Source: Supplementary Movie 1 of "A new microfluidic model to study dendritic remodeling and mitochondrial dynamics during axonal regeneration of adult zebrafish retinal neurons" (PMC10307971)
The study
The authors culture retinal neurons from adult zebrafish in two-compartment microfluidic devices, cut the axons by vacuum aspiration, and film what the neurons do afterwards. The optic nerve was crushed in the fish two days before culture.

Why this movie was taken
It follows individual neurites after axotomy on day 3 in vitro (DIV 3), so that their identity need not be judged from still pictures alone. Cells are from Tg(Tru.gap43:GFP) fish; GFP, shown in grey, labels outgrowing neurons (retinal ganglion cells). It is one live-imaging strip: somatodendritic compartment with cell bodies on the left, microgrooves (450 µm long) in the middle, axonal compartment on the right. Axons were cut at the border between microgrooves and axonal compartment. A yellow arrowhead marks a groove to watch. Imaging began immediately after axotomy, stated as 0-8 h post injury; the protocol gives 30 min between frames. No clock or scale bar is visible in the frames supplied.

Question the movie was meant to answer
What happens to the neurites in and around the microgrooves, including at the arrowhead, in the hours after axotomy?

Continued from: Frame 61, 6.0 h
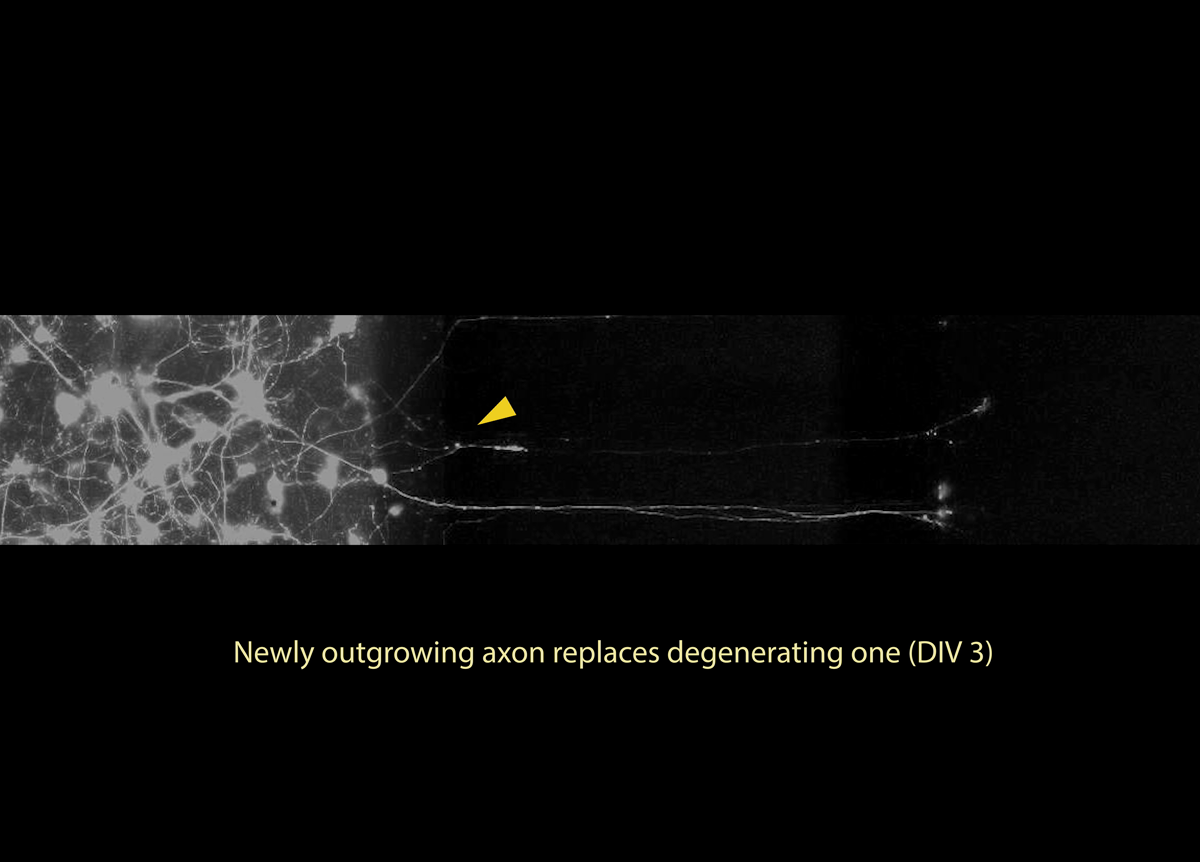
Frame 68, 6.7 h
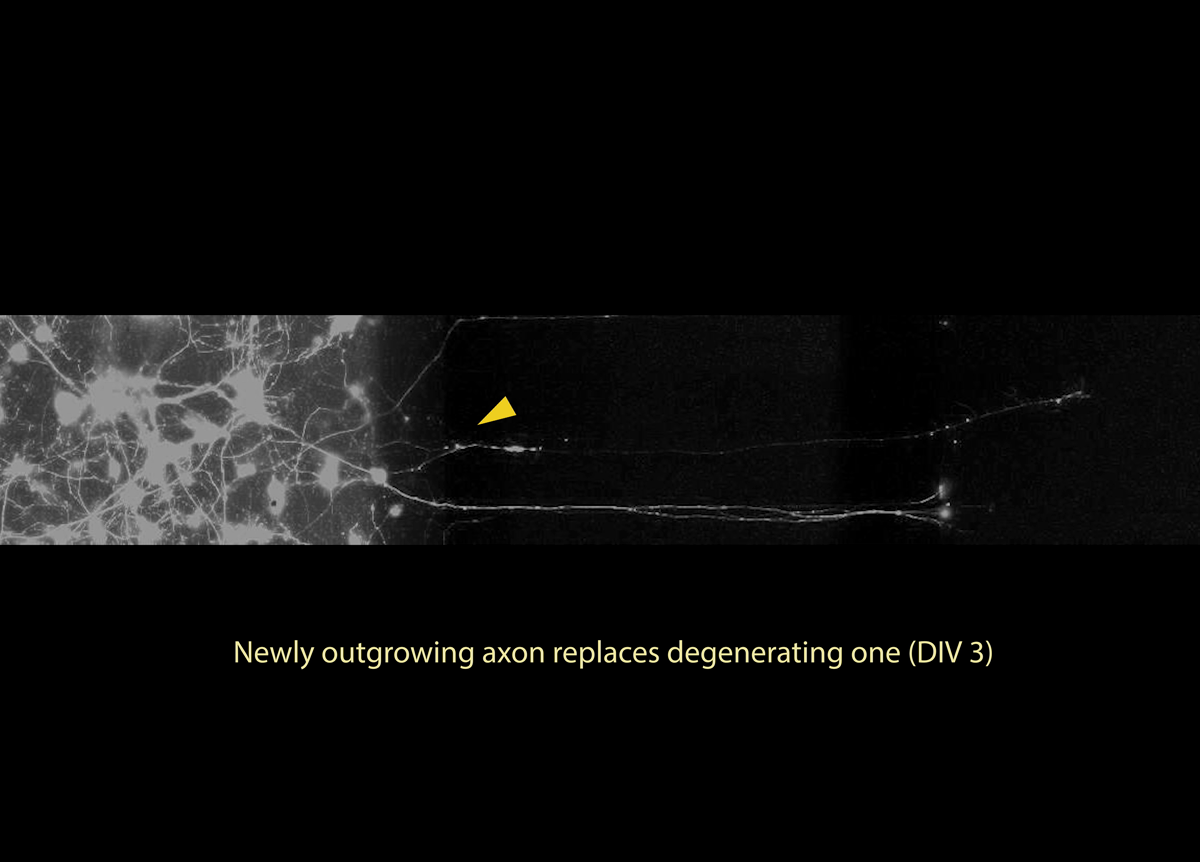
The replacing axon has resumed fast growth in the open compartment, so its slowdown after leaving the groove was a pause and not a limit. Its tip gained roughly 90 µm along the same oblique heading, close to its pace inside the groove. The walls are therefore not needed for this speed; soma-side supply and substrate adhesion probably sustain it. The distal shaft now bears fine side processes, likely filopodia or short branches sampling space the walls had denied it. The shaft behind stays thin but continuous.

The follower has nearly stalled: its bright swelling stays in place, with only a small spot slightly ahead, so the pioneer's shaft alone does not ensure rapid advance.

At the cut bundle, the tips have condensed into two rounded bulbs, and one strand now visibly leads to the upper one, supporting its reading as an axon tip. A faint process reaches some 40 µm beyond the lower bulb, so growth and swelling coexist there. Around the somata, clusters have broadened and partly merged, consistent with continued adhesion and tension.

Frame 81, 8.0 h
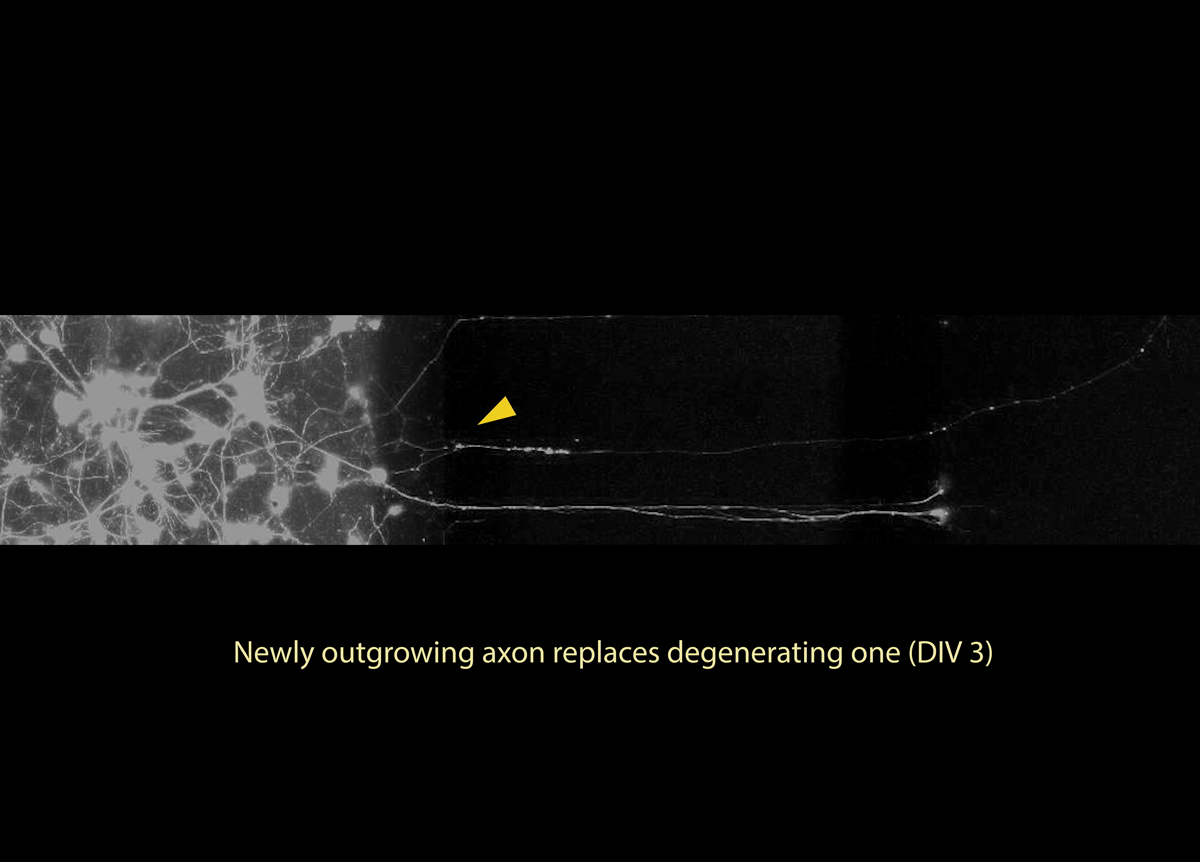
The replacing axon keeps elongating and now leaves the field, so growth after the groove exit is sustained. Its tip gained about 80 µm by 7.4 h, close to its earlier pace, and ended in a spread growth cone. By 8.0 h its shaft reaches the field edge, making the final gain a minimum. The path curves further from the groove's line, while most of the fine side processes have gone, leaving a smooth, sparsely beaded shaft. They were probably transient filopodia, withdrawn as the shaft consolidated.

The follower's compact swelling has spread into a row of beads along the pioneer's line, with its bright front about 25 µm further in after a small pullback. It is therefore advancing intermittently, though redistribution of material within the pioneer's shaft could look the same.

The cut bundle's shafts survive, with their bright bulbs at the border. The faint process beyond the lower bulb persists at about the same length, some 45 µm, so it is a stable outgrowth that has stopped advancing. Injured axons here mostly store label in bulbs and regrow little, unlike the newcomer. Around the somata, a spindle-shaped cell has moved to the upper cluster, and the clusters are now more broadly joined, probably by adhesion and migration.

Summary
Adult zebrafish retinal ganglion cells restore outgrowth here mainly by sending a new axon along a vacated path. At 0 h the arrowhead groove held a thin, beaded cut axon. By 0.7 h its soma-side stretch had lost most of its label, by 1.4 h an isolated length remained between two swellings, and by 2.0 h this had fragmented, probably through calcium-driven cytoskeletal cleavage. A neurite tip stayed near the groove mouth from 0 to 2.0 h, then grew in by 2.7 h. Its growth cone crossed most of the groove by 4.7 h at roughly 150 µm/h, suggesting steady microtubule assembly and membrane supply. It reached the axonal compartment by 5.4 h, paused and turned, resumed fast growth and left the field by 8.0 h. A second bright front followed intermittently.

The lowest cut bundle stayed continuous. Its tips remodelled and ended as two bright bulbs at the border, with one faint process about 45 µm beyond. An axon in the uppermost groove faded. Soma clusters changed little that can be read until after 6.0 h, when they joined.

The movie holds thirteen distinct time points, 40 min apart if it spans 8 h; at the protocol's 30 min, all rates would be a third higher.

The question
Neurites meet different fates after axotomy: one cut axon degenerates and a newcomer replaces it, the lowest bundle survives with bulbs and little regrowth, and another axon probably dies back. At the arrowhead replacement is clear: an old axon failing from 0.7 h, fragments at 2.0 h, a new growth cone at 3.4 h, exit by 5.4 h. The wider question is answered only partly. Few grooves are visible. The newcomer can be followed to a neurite beside a soma at the groove entrance, but not securely into a cell, so it could be an uncut axon, a dendrite-derived process or a sprout from the injured axon's own soma-side remnant. Its long, fast growth suits an axon, but no marker confirms this. In the authors' companion recording (Movie 5), other cut axons do regrow into the axonal compartment, so poor regrowth here is not general.

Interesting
First, the arrowhead axon faded from its soma end before it fragmented, while the bundle survived. In rat cortical neurons cut in similar chambers, soma-side axons form bulbs without complete fragmentation (PMC5109185). The bundle resembles that case; the arrowhead axon may instead have lost its soma. The order of loss is clear, its cause uncertain. Sparse labelling with calcium imaging and calpain inhibition would test it.

Second, the newcomer passed the level of the border where cut tips remained as bulbs, and grew almost as fast in the open as in the groove. The bulbs' signal rose severalfold, as if delivery continued while extension did not. The block may lie in those injured tips, perhaps in disordered microtubules, although local debris could differ. I am moderately confident; imaging EB3 comets and applying low-dose microtubule stabiliser would help.

Third, the follower repeatedly stalled although a pioneer shaft lay ahead. It may be a different neurite type, compete for supplies, or be a bolus or actin wave inside the pioneer, since the two overlap from 6.0 h. Confidence is low, from one case. Two-colour labelling, an actin reporter and laser ablation of the pioneer could distinguish these.

